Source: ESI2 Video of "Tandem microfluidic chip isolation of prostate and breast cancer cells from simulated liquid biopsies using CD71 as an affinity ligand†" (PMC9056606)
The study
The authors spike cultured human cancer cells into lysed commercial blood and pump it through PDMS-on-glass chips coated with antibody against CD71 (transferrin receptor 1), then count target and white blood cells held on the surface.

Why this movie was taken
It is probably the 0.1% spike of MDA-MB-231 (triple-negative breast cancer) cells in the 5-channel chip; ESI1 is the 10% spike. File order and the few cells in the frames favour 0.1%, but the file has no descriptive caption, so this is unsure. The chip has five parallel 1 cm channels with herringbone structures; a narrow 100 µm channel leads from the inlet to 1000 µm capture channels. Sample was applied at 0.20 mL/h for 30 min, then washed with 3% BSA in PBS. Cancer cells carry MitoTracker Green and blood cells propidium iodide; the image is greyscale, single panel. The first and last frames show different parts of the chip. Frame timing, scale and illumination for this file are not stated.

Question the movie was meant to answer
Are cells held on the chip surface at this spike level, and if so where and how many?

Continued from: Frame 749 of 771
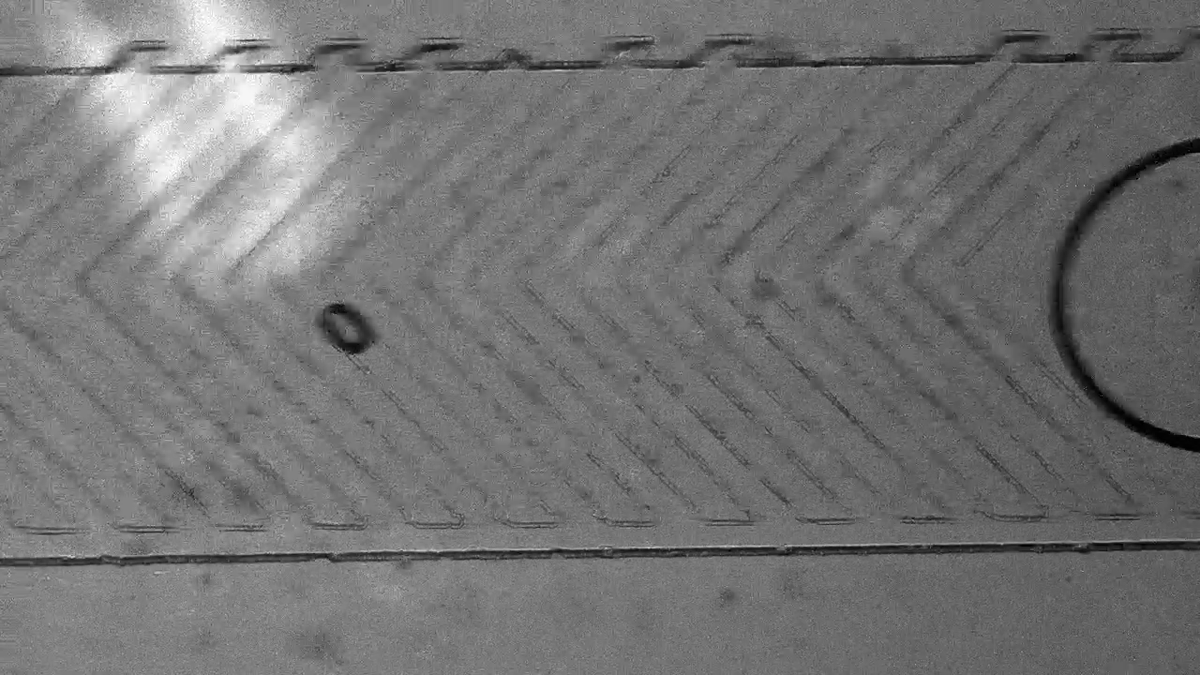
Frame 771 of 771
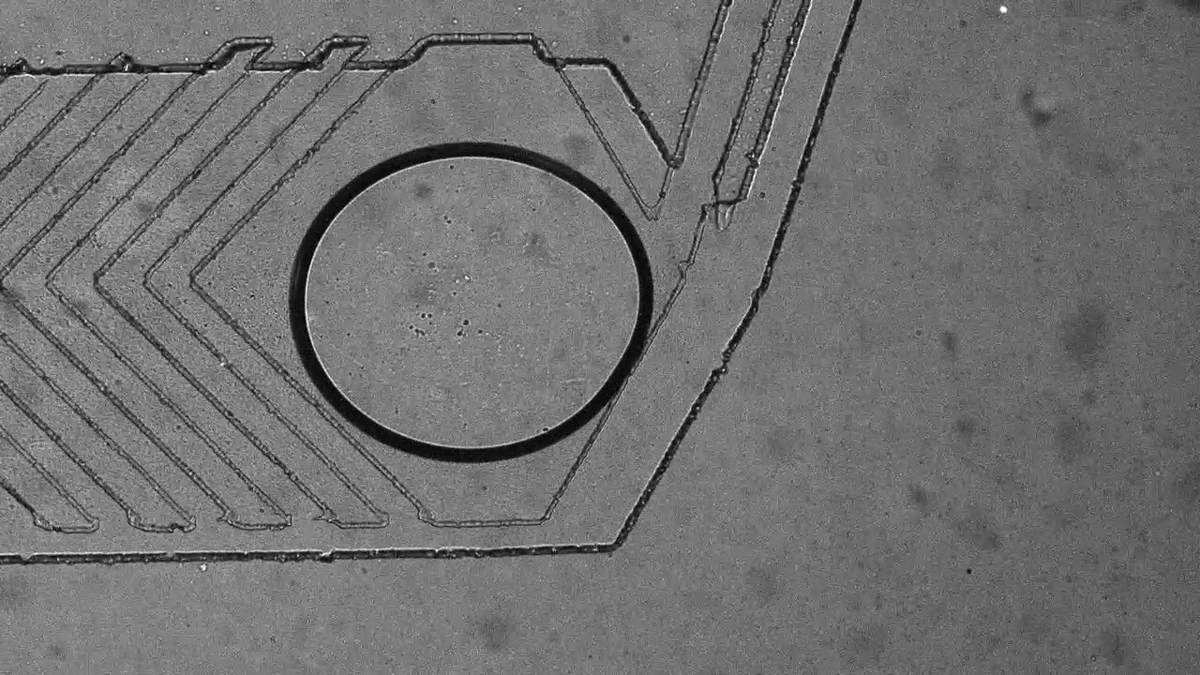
The outlet end of this probable outermost channel also holds no visible stained cells: the last chevrons, the chamber and the start of the narrow exit are sharp, and no bright body is held or leaves. The large bubble, about 730 by 650 µm, keeps its place in the ridge-free outlet chamber. A tiny unstained speck slips past it, through the gap beside the side wall, while another speck there stays fixed. Fluid therefore still leaves this channel around the bubble, too gently to dislodge it. The bubble could narrow the way out and divert sample elsewhere, if present during loading. The few-micrometre dark specks seen through it are probably residue.

A stationary bright speck of roughly 10–15 µm lies outside the channel walls, probably a particle, so brightness and size alone do not identify a captured cell.

Overall, bodies consistent with rare MDA-MB-231 cells are retained unevenly, mostly near chevron tips in the middle channel and one neighbour, and they stay while other material moves with the fluid. Identity, CD71-specific binding and capture efficiency remain unproven.

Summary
The chip should hold MDA-MB-231 cells when CD71 on their membranes binds antibody strongly enough to resist flow, while herringbone swirls bring cells to the walls. The file gives no time scale, so I use frame numbers. The view tours a loaded chip through which fluid is still flowing: one bright body enters, another leaves, and unstained specks and debris drift toward the outlets. No cell is seen attaching.

- Frames 1–123: The inlet is nearly empty. Isolated bright bodies lie among the first ridges, and two small ones lie in an outer channel.
- Frames 221–351: In the neighbouring channel one body drifts out past the last ridge (221–241), while about eighteen others and a touching pair at the first ridge stay, mostly near chevron tips.
- Frames 353–383: A cell-sized body enters the middle channel, slows as the channel widens and slides inward over the ridges until lost from view; bodies farther along do not move.
- Frames 389–497: The middle channel holds about twenty-five bodies, many near chevron tips and some beside debris. Loose clumps slide past held cells (447–469). Its exit is clear.
- Frames 549–635: The other neighbour shows two large and two small bodies, and none in its inlet half.
- Frames 635–771: The opposite outer channel shows none where sharp, although specks drift through it and past a bubble in its outlet chamber.

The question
Partly answered. Bodies of plausible cell size are held on the chip, mostly near chevron tips in the middle channel (frames 371–491) and one neighbour (247–341). The best evidence of retention is that they stay fixed while another bright body drifts through the same view (371–379) and while debris slides past (249–259, 447–469). I estimate about 50 held bright bodies in all: about twenty-five, about twenty, four, two and none across the channels. Blur, glare and quick passes make this approximate. Greyscale cannot separate MitoTracker-stained tumour cells from propidium iodide-stained white cells, and some bodies, especially those near 10–15 µm, may be particles. No antibody-free control or input count appears, so CD71 specificity and capture efficiency are unanswered. The 0.1% spike itself is also unconfirmed.

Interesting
1. Blood remnants share the capture sites, but some pass by. Granular debris lies at some of the same chevron tips as bright bodies (frames 461–491), yet loose clumps drift past held cells (249–259, 447–469). Flow may deposit both, or some debris may bind antibody: reticulocytes carry CD71 until they shed it on maturing (PMC4220676), so their membranes could compete with tumour cells. The shared location and the drifting are clear; CD71 binding is a guess. Compare isotype-antibody chips, and stain debris for CD71 and glycophorin A.

2. Many held bodies are in twos or threes (frames 309, 351, 397, 475). The E-cadherin promoter is hypermethylated in MDA-MB-231 (PMC6875428), so incomplete dissociation, sticky DNA or capture of one cell by another is likelier than strong junctions. The touching is clear; its cause is unknown. Film loading, and compare strained or DNase-treated suspensions.

3. Most bodies stay while at least two drift (frames 221–241 and 353–383). Unbound cells may carry less CD71, may be dying, or may simply not have touched the wall yet; the entering one was still being carried inward when lost. The movement is clear, the cause unknown. Follow single cells for longer, and compare CD71 and viability between the outflow and held cells.

